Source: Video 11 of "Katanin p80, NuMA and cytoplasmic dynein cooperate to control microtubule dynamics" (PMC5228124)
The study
The authors examine what p80 and its partner proteins do in dividing and migrating cells, using cultured cells, mouse embryonic brain, purified proteins, and human induced pluripotent stem cells and their derivatives from controls and from a patient with a KATNB1 mutation and a brain malformation.

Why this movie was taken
It is the wild-type control for a pair of movies comparing cell survival in control and patient-derived neural progenitor cells (NPCs). The cells are human wild-type NPCs, differentiated from induced pluripotent stem cells and plated on Matrigel-coated dishes. Red is H2B-mCherry, marking nuclei; green is a tubulin-GFP construct (TUB GFP), used to show the cytoplasm. Single panel, no printed clock. The legend states observation for 10 h at 5-min intervals; the file has more distinct frames than that implies, so the exact time per frame is uncertain. Scale bar (white, lower left) 20 µm.

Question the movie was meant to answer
Over the observation period, do any of these control cells die, as judged by their nuclei, and if so when and where?

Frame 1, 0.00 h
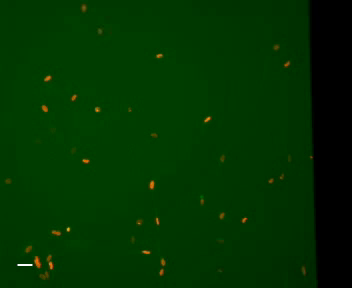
These are human neural progenitor cells, which in the developing cortex divide to renew themselves and to produce neurons; here they sit on Matrigel, a laminin-rich matrix that supports their adhesion and survival. Histone H2B-mCherry sits in nucleosomes, so it reports how chromatin is packed: a smooth oval in interphase, a dense plate in metaphase, and in apoptosis a shrunken, bright mass that often breaks into fragments as caspases drive chromatin collapse. Katanin p80 is the regulatory partner of the microtubule-severing p60 subunit, and its loss could harm progenitors through faulty division. These wild-type cells set the baseline death rate against which patient cells will be compared.

At the start the culture is sparse, and most of its few dozen nuclei are smooth ovals about 10 µm long, as expected of living interphase cells. Their H2B-mCherry brightness varies, probably through uneven expression or focus. One small, round, compact body, strong in both markers and lying beside an elongated nucleus near the lower-left cluster, could be an already dying cell, though a rounded mitotic cell or debris is possible. A few other nuclei are small or carry a bright spot. TUB GFP barely rises above background, so cell bodies cannot be traced, and survival must be judged from chromatin over time.

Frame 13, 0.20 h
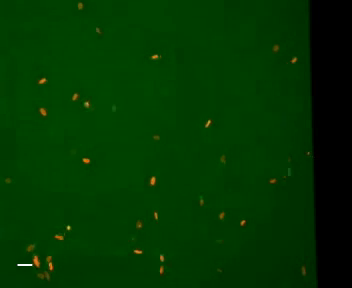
The progenitors are mainly migrating, and no nucleus clearly dies. Several nuclei are displaced in different directions by up to about 10 µm while keeping smooth oval chromatin, which argues for individual crawling rather than stage drift. Each 5-minute exposure is held for about five frames, so this interval spans three exposures, or 10 min, and the fastest of these nuclei advance about 1 µm per minute. Neural progenitors generally pull themselves along laminin through integrin adhesions and actomyosin, with microtubules and motors moving the nucleus.

Two small, spotted bodies in the upper-left group move farthest, about 15–20 µm, both in roughly the same direction. The larger one ends beside an oval nucleus and stays compact; the smaller loses most of its H2B-mCherry signal, leaving a faint TUB GFP patch. They are probably rounded, loosely attached cells or cell remnants, so this fading could be a shift in focus, and compression also smears such weak signals. The compact body near the lower-left cluster persists without fragmenting or dividing, so it cannot yet be counted as a new death.

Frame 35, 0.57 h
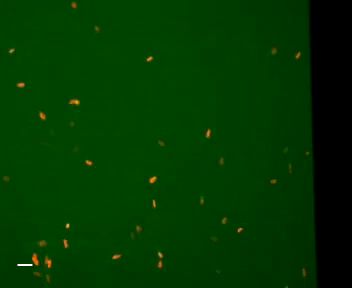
No nucleus shows a convincing collapse or fragmentation here, and the wild-type progenitors remain motile. Two intact oval nuclei, one in the upper-left group and one near the bottom, each travel about 30 µm, while another cell crawls in from the left edge. Other nuclei barely move, so this is cell-by-cell motility. The elongated nucleus beside the compact body near the lower-left cluster swings from roughly horizontal to nearly upright; its cell is probably turning as forces on the nucleus shift.

In the upper-left group, the larger spotted body moves against its oval neighbour until their H2B-mCherry signals merge into one broad, bright profile. This is probably contact or overlap, though a dying cell or remnant cannot be excluded. The smaller body seems to keep moving past them and reappears as a weak oval with some H2B-mCherry, so its earlier fading more likely reflected focus than chromatin loss. The compact body remains bright, unfragmented and nearly stationary, as a dead cell or remnant might, but its fate is unresolved.

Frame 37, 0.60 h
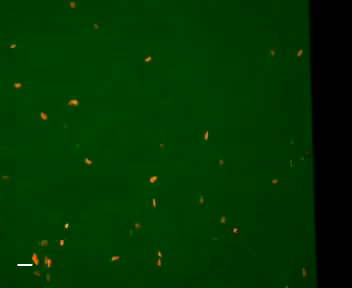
Two wild-type progenitors change nuclear shape in ways that could precede division or death, though neither is a confirmed death. To the right of the bottom-centre pair, a curved, elongated nucleus becomes a small, round body with a bright core, shifting about 6 µm. Its H2B-mCherry signal first weakens relative to TUB GFP and then returns, so its colour balance is unreliable, but the rounding persists. Beside the long-standing compact body, the nucleus that had swung upright shortens from about 12 to 8 µm and stays short. Both cells may be rounding for mitosis, condensing chromatin in early apoptosis, or tipping so the nucleus is seen end-on. A metaphase plate splitting in two would favour division; lasting shrinkage or fragmentation would favour death.

The compact body is unchanged, and most other nuclei remain intact with only small displacements. A dim nucleus near the centre shrinks to a faint spot, but weak signals elsewhere also fade, so focus or compression could explain it.

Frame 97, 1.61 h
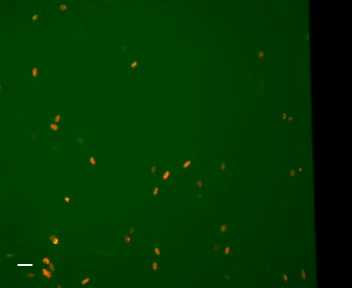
The wild-type progenitors keep crawling, and the suspected deaths mostly resolve as intact cells. The cell that rounded to the right of the bottom-centre pair re-elongates and moves about 30 µm without dividing, so its rounding was probably a brief change in adhesion or nuclear tilt. The dim central nucleus is an oval again, which makes focus the better explanation for its shrinkage. Two nuclei disappear only by crossing the top and right edges, so they are not deaths.

Of the compact body and shortened nucleus near the lower-left cluster, the one farther from the cluster travels about 35 µm away unfragmented, over half of it in a single 5-minute exposure, so it may drift as well as crawl. The other stays and becomes notched, almost a horseshoe, before meeting a dim oval nucleus. A bent nucleus, mitotic chromatin or early apoptotic condensation could look like this; no fragmentation or split follows yet.

In the upper-left group, the merged profile separates into two, confirming overlap. The larger spotted body then crosses about 90 µm to the left edge in only 15 min, up to 43 µm in one exposure, whereas most nuclei move 1–2 µm. Crawling cannot readily explain that, so it is probably a rounded, loosely attached cell or remnant carried by fluid; its chromatin stays compact and whole on the way.

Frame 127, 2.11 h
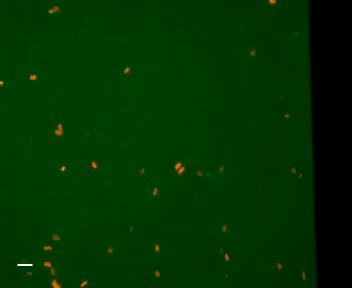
No wild-type progenitor clearly dies; the cells keep crawling and now meet more often. Two central nuclei, already separate, converge until they lie side by side, so this pair comes from contact, not division. Another pair near the upper-left corner closes up similarly.

The notched cell leaves its dim neighbour, and its chromatin lengthens into a two-lobed bar about 11 µm long. That argues against irreversible apoptotic collapse; a constricted nucleus or early chromosome separation is possible, but no two daughters have separated. The other compact body moves about 40 µm, mostly early, then slows. It stays bright and unfragmented, probably a living rounded cell, although passive drift could also move it. The spotted nucleus left of the bottom-centre pair travels about 25 µm; the speck briefly left behind is probably compression residue, not a shed fragment.

Near the right edge, a small body leaves its neighbour, and with the last exposure change its H2B-mCherry drops out in one step, leaving faint TUB GFP. So abrupt a loss in a weakly labelled, moving cell is better explained by recording or focus than by death.

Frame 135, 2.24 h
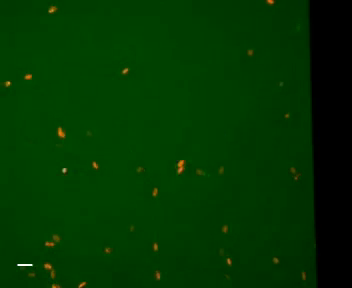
No wild-type progenitor shows clear chromatin breakup here; contact and rearrangement continue. The central pair pivots from lying obliquely side by side to nearly end to end, both nuclei intact, as the cells probably crawl around each other. In the upper-left group, two lobes blend into one elongated H2B-mCherry profile; renewed overlap is likelier than collapse, since little signal is lost. The two-lobed bar in the lower-left cluster shifts about 5 µm toward a dim neighbour but keeps its form, so its lobes are not separating as anaphase chromosomes should.

The bright compact body below the upper-left group jumps about 17 µm sideways in one 5-minute exposure and about 20 µm back in the next, whereas most nuclei move only 1–2 µm in that time. This weakens the case for crawling: it is probably a rounded, poorly attached cell or remnant shifted by fluid. Its H2B-mCherry weakens relative to TUB GFP mainly when it jumps and recovers between, so motion or compression could explain this; its death remains unproven.

Near the right edge, the faint TUB GFP body moves about 19 µm, and its H2B-mCherry partly returns each time an exposure settles. It is therefore a weakly labelled nucleus, and its fading does not indicate death.

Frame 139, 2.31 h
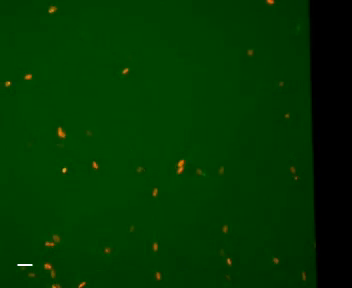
No wild-type progenitor dies here, but the interval cannot show it either way: all these frames belong to one 5-minute exposure held on screen, so no biological time passes. The end-to-end central pair and the unsplit two-lobed bar in the lower-left cluster are therefore not evidence that migration paused.

What changes is only how completely the same exposure is recorded. The compact body below the upper-left group gradually regains H2B-mCherry relative to TUB GFP without moving, as does a faint body near the right edge. A cell could not rebuild its histone pool within a single exposure, so their earlier fading was a recording artefact of movement. A TUB GFP-only appearance is thus weak evidence for death in this movie, though the compact body's shape still leaves its viability open.

Lower along that edge, the smaller body of a close pair sharpens into a small spot. Within one exposure this must be clearing of compression smear, not chromatin condensation.

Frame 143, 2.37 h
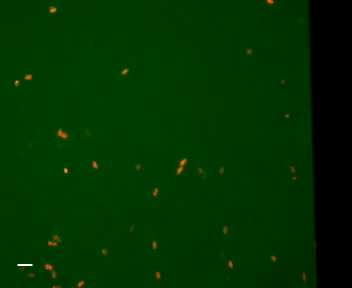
No wild-type progenitor clearly dies; the cells make one small step of crawling, all at the start of the interval, then hold still. This synchronous stop-and-go is the change from one 5-minute exposure to the next, not behaviour of the cells, so the step is what they covered in 5 min.

The small, bright, rounded cell near the left edge, probably the spotted one that left for that edge earlier, moves most, about 12 µm toward an oval neighbour. Its H2B-mCherry drops relative to TUB GFP on arrival, then partly returns without further movement, again fitting a recording artefact rather than histone loss. In the upper-left group, the merged profile bends into an L with more distinct lobes, supporting two touching nuclei over a collapsing one. The two-lobed bar in the lower-left cluster shifts about 4 µm toward its dim neighbour without its lobes separating, so anaphase remains unsupported. The small spot near the right edge stays compact and unfragmented, its fate unresolved.

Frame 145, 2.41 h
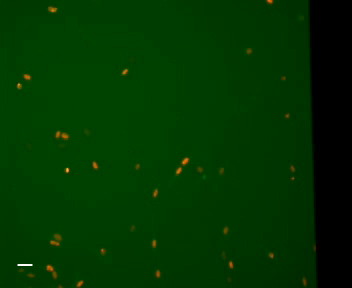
No wild-type progenitor clearly dies; at the change to the next exposure, the cells take one small crawling step of mostly 2-7 µm. The picture also sharpens everywhere, so slight gains in H2B-mCherry or clearer outlines need not be biological.

In the upper-left group, the L-shaped profile resolves into two smooth, intact nuclei, which confirms two touching cells and rules out a collapsing nucleus. The central pair also opens a narrow gap as the upper nucleus shifts about 3 µm away. These contacts are evidently loose and reversible, as expected of migrating progenitors. The bar in the lower-left cluster keeps its two joined lobes, again favouring a constricted nucleus over anaphase.

The small body near the right edge is a bright point about 4–5 µm across. It has been this small since the first frame, when it lay farther up the same edge, and has drifted alongside several neighbours without shrinking or fragmenting. It is therefore not a nucleus collapsing during the movie, but a remnant already present or a small, weakly labelled cell. Beside a dim nucleus right of the central pair, a TUB GFP spot lacks visible H2B-mCherry; it has stayed within about 15 µm of that nucleus from the start, so it is probably part of the same cell.

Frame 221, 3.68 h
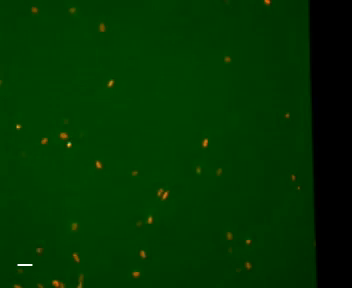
No wild-type progenitor shows clear chromatin breakup; intact cells keep crawling and exchanging partners. The central pair separates, each nucleus travelling about 35 µm in opposite directions, and the lower one settles beside a new neighbour. Below them, another nucleus advances about 30 µm toward this new pair behind a very faint TUB GFP process roughly 40 µm long. This is probably nucleokinesis: the cell extends a microtubule-rich leading process, and motors and actomyosin then bring the nucleus forward. The overlapping pair near the upper-left corner also parts, so contacts remain transient.

In the lower-left cluster, the two-lobed nucleus leaves its dim neighbour and apparently passes the spotted cell arriving from the other side. Its bright chromatin shortens to a compact mass, then lengthens again. Three nuclei remain, so this is most likely reversible deformation, without division or apoptosis, although identities are less certain at the crossing.

The compact body below the upper-left group advances about 34 µm in one direction and meets an oval nucleus. This persistence revives crawling and weakens my earlier idea of a fluid-shifted remnant.

The TUB GFP spot right of the central pair draws in against its nucleus, as one cell's cytoplasm could. The tiny right-edge body is unchanged in size, so still shows no collapse.

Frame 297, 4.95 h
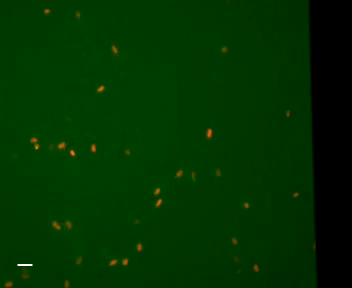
No wild-type progenitor is seen undergoing apoptosis, and one long-suspected cell now looks alive. The compact body below the upper-left group becomes a smooth, elongated nucleus about 10 µm long, and stays so as it moves past its oval neighbour. Its chromatin was therefore not irreversibly collapsed; it was probably a rounded cell that re-spread, which argues against a remnant.

Migration and partner exchange continue. In the centre, one nucleus leaves a touching pair while another cell crawls about 40 µm to replace it, along the line its TUB GFP process had taken. A two-lobed nucleus in the lower-left cluster travels about 50 µm without its lobes parting, so a constricted interphase nucleus fits better than anaphase. Two nuclei separating near the bottom differ in brightness and show no preceding metaphase plate, so probably they had overlapped.

The tiny right-edge body fades gradually over about an hour while its larger neighbour moves close by, then is gone. It sheds no fragments, and because it was already this small at the start, no living nucleus is seen to collapse here. Clearance of an old remnant or focus loss could explain the fading. Other disappearances are exits at the edges.

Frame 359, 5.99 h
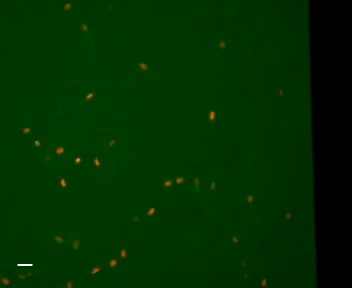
The wild-type progenitors keep crawling, and none shows convincing apoptotic chromatin breakup. The two-lobed nucleus in the lower-left cluster leaves its dim partner and travels a curved path of about 60 µm toward the upper-left group with its lobes joined, further evidence for a living, deformed interphase nucleus.

Near the upper-left corner, a nucleus advances about 20 µm along the direction of a faint TUB GFP process ahead of it. This probably shows nucleokinesis again: the leading process extends first, then the nucleus moves into it. In the centre, one nucleus leaves its neighbour to pair with another, so contacts remain reversible.

The bright elongated nucleus below the upper-left group shortens late into a compact mass. Condensation is possible, but it is probably the cell that re-spread earlier, so reversible rounding or tilt is as plausible. The TUB GFP spot right of the central pair is distinct again, 7–9 µm below its dim nucleus, which favours that cell's own cytoplasm over a free fragment.

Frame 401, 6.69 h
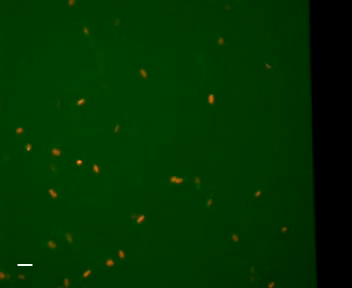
No wild-type progenitor shows chromatin breakup, and crawling continues at different paces. The two-lobed nucleus that had been travelling toward the upper-left group turns back: it briefly shortens to a compact mass, then lengthens and heads away, lobes still joined. Reversible shortening during a turn fits a nucleus deformed by cytoskeletal forces, or tilting, better than apoptosis.

The compact nucleus below the upper-left group differs: it stays small and bright throughout and moves only a few micrometres. Lasting condensation keeps it a death candidate, but it has not fragmented and has re-spread before, so sustained rounding remains possible.

The central pair closes from about 16 to 8 µm and touches, again contact rather than division. To its right, a nucleus moves about 20 µm, with faint TUB GFP at both ends, probably cytoplasm along its axis of travel. The TUB GFP spot nearby stays beside its dim nucleus, supporting that it belongs to that cell.

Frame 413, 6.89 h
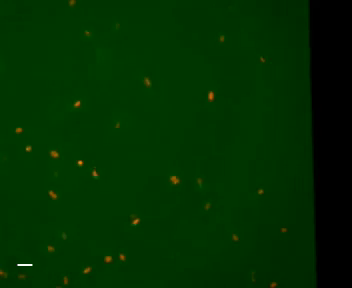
The wild-type progenitors keep crawling, and no nucleus convincingly breaks up. The touching central pair swings from nearly end to end into a tight, partly overlapping cluster; both cells probably crawl around each other, and no daughters form. The bottom-centre pair also reorients, but stays about 19 µm apart. Near the upper right edge and in the upper middle, two nuclei each advance about 12 µm, while others barely move.

The compact nucleus below the upper-left group remains small, round, bright and almost stationary. Its persistence keeps death possible, but without fragments it could still be a rounded living cell. Its elongated neighbour moves about 7 µm and abruptly looks tapered at the end, with a speck behind and TUB GFP ahead. Similar offsets appear simultaneously at other nuclei, so a motion or compression artefact is likelier than fragmentation.

Right of the central pair, TUB GFP now tapers directly from the dim nucleus, strengthening the view that it is that cell's cytoplasm.

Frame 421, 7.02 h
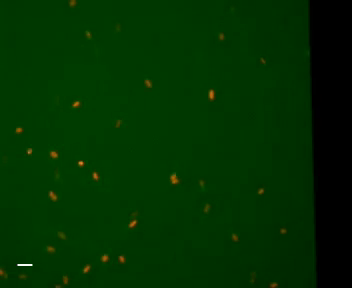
The wild-type progenitors take one small crawling step, mostly 2-5 µm, and none shows chromatin breakup. The elongated neighbour of the compact nucleus is a smooth oval again, without its speck or offset TUB GFP, which supports artefact over fragmentation. The compact nucleus itself stays small, bright and almost stationary; it remains an unconfirmed death candidate.

In the central cluster, the joined H2B-mCherry profile narrows and becomes more upright, with lobes still touching. The two cells are probably still turning around each other; the lobed outline could suggest fragmentation, but nothing detaches and little signal is lost. Right of them, the dim nucleus shifts about 3 µm toward its tapered TUB GFP side, a hint of nucleokinesis, though the step is small.

Other contacts loosen: above the bottom-centre pair, a bright nucleus moves about 5 µm from its dim neighbour, and the bottom-centre pair widens from about 19 to 23 µm. Both dim and bright nuclei persist, consistent with separation of living cells.

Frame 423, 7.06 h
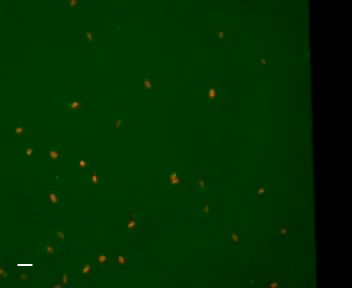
The wild-type progenitors take one more small crawling step, after a repeated exposure, and no nucleus visibly breaks up. Most shifts are 1-4 µm: the left cell of the bottom-centre pair moves about 3 µm away from its partner, widening their gap to about 25 µm, while the two-lobed nucleus moves a similar distance with its lobes still joined. The compact nucleus below the upper-left group shifts about 2 µm but stays small, bright and unfragmented, so its fate is unchanged.

Several dim bodies across the field lose H2B-mCherry together, some leaving only a TUB GFP speck. Simultaneous deaths among unconnected cells are unlikely; recording loss of weak signal explains this better, so these are not counted as deaths.

The central cluster holds its shape, so its turning has paused. To its right, the dim nucleus with tapered TUB GFP barely moves, leaving the earlier hint of nucleokinesis unsupported.

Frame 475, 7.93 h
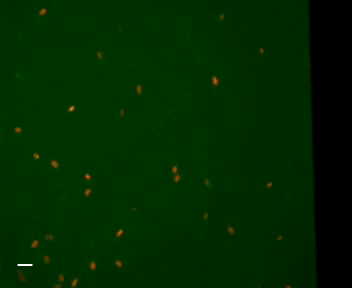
The wild-type progenitors keep crawling in different directions, and none shows clear apoptotic breakup. The central cluster opens into two compact nuclei about 13 µm apart, each keeping its H2B-mCherry signal, so its lobed outline was cell contact rather than fragmentation.

The two-lobed nucleus covers about 65 µm in a fairly steady run toward the lower-left cluster. Its chromatin smooths into an oval, pinches into two lobes, shortens and lengthens again, as expected if cytoskeletal forces repeatedly deform a living nucleus.

The compact nucleus below the upper-left group stays small and bright but moves about 19 µm, with its neighbour travelling a similar distance. Renewed movement weakens the case for death, although being dragged along is possible.

Some dim bodies regain weak H2B-mCherry, supporting recording loss over simultaneous death. A TUB GFP patch without visible H2B-mCherry drifts in from the left edge; it may be an out-of-focus cell or a fragment.

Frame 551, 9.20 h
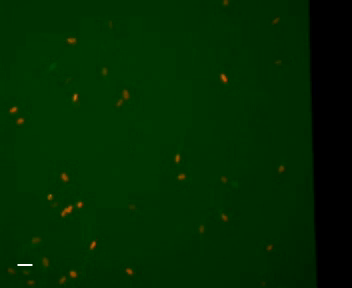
The wild-type progenitors stay motile, and none shows clear apoptotic breakup. A bright nucleus leaves the lower-left cluster, probably the two-lobed one, stretches into a bar, shortens, then crawls about 55 µm to touch an elongated nucleus coming the other way. Their H2B-mCherry signals now form a lobed chain that could pass for fragmentation, but two intact nuclei were visible just before contact.

Beside this chain, a small bright nucleus stays compact while moving nearly 40 µm. Another, with mottled chromatin and an off-centre bright spot, travels about 55 µm past its oval neighbour. Uneven condensation keeps death possible for the mottled cell, but sustained travel without shedding pieces favours a living one.

The central pair separates from about 12 to 24 µm, while two dim nuclei above meet. Right of centre, the TUB GFP patch moves ahead of its dim nucleus, leaving a gap of about 15 µm; it may be leading cytoplasm or, contrary to my earlier view, a separate cell. The patch from the left edge advances nearly 50 µm, so a weakly labelled or out-of-focus cell now seems likelier than a fragment.

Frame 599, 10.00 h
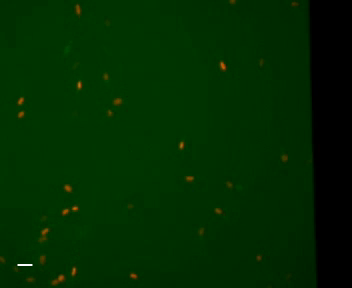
The wild-type progenitors stay motile to the end, and none shows confirmed apoptotic breakup. The lobed chain in the lower-left cluster resolves: one nucleus crawls off about 35 µm to a dim neighbour, while the other overlaps the small compact nucleus, then both part intact. This confirms contact over fragmentation and favours life for the compact cell.

The mottled cell drifts, then moves about 17 and 31 µm in two successive 5-minute exposures and is last seen some 15 µm from the left edge, still unfragmented. Steps this large suggest a rounded, loosely attached cell being carried, and it has probably left the field, but its exit was not seen, so its fate is open.

Near the upper-left corner, a nucleus first turns upright, then travels about 40 µm along its new axis, as if the cell repolarised before nucleokinesis. The central pair widens to about 45 µm. Right of centre, the TUB GFP patch and dim nucleus move together at a near-constant gap, again favouring one cell.

Overall, this control shows no death, and fragment-sized bodies have not accumulated. The vanished right-edge body was tiny from the first frame, so it does not count as a collapse seen here.

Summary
Human wild-type neural progenitors live here as sparse, crawling cells on Matrigel. In such cells, integrin adhesions, actomyosin and microtubule motors generally move the body and nucleus; this movie shows mainly the nuclei, through H2B-mCherry, because TUB GFP is faint. Each 5-minute exposure is held for about five frames, giving 121 exposures over 10 h. Nuclei kept moving individually throughout, typically ending about 15 µm from where they were an hour before, and paired and parted repeatedly. The central pair formed by about 2.1 h and separated by 3.7 h; a later cluster at 6.9 h opened by 7.9 h with both nuclei intact. Lobed profiles in the upper-left group (2.4 h) and the lower-left cluster (9.2–10.0 h) likewise resolved into separate nuclei, so contact had mimicked fragmentation. Near the centre (about 2–4 h) and the upper-left corner (about 5–6 h), nuclei advanced behind faint TUB GFP processes, probably nucleokinesis. No division was confirmed. Visible nuclei fell from about 40 to about 30, as cells crossed the edges and H2B-mCherry dimmed by about a quarter, so the count alone does not measure survival.

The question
No control cell was seen to die: no nucleus collapsed and broke up, and fragment-sized H2B-mCherry bodies fell from about seven to none. By the same count in the paired patient movie they rose from about four to about forty, so death of that kind would have been visible here. Three objects limit certainty. A tiny body near the right edge faded between about 3.8 and 4.8 h, but it was that small from the first frame, so it is an old remnant or a small, weakly labelled cell, not a collapse. The compact cell first seen near the lower-left cluster stayed unfragmented for 10 h, elongated at about 5 h and kept moving, so it is probably alive. A mottled, rounded cell was last seen near the left edge at about 9.9 h; it moved up to 43 µm in 5 min, so it was probably loosely attached and carried, and its fate is open. Weak signal, compression and edge crossings mean an occasional death could still be missed.

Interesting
Mitosis was not confirmed among a few dozen cells over 10 h. Human apical progenitors in organoids cycle in about 46 h (PMC5110243), so roughly seven divisions would be expected if all these cells cycled at that rate. They may cycle slowly or be turning into neurons. I am moderately sure of the absence, since a mitosis should span several exposures, but not of its cause. EdU, phospho-histone H3 and SOX2/doublecortin staining, with longer imaging, would test this.

One nucleus repeatedly pinched into two lobes, shortened and smoothed while travelling (most clearly 5–8 h). Cytoskeletal forces may squeeze a soft nucleus. I am fairly sure the shape was reversible, less sure of identity at every crossing. Confocal imaging with a lamin marker, plus blebbistatin or low-dose nocodazole, would test the forces.

Right of centre, a TUB GFP patch stayed within about 5–16 µm of one dim nucleus for all 10 h as both wandered, so it is probably part of that cell. In migrating neurons, a cytoplasmic swelling holding the centrosome and microtubules forms ahead of the nucleus, which then moves into it (PMC5532600); microtubule regulators such as katanin could matter there. Here the patch sometimes led and sometimes trailed, so the match is tentative. Membrane and centrosome markers would decide.

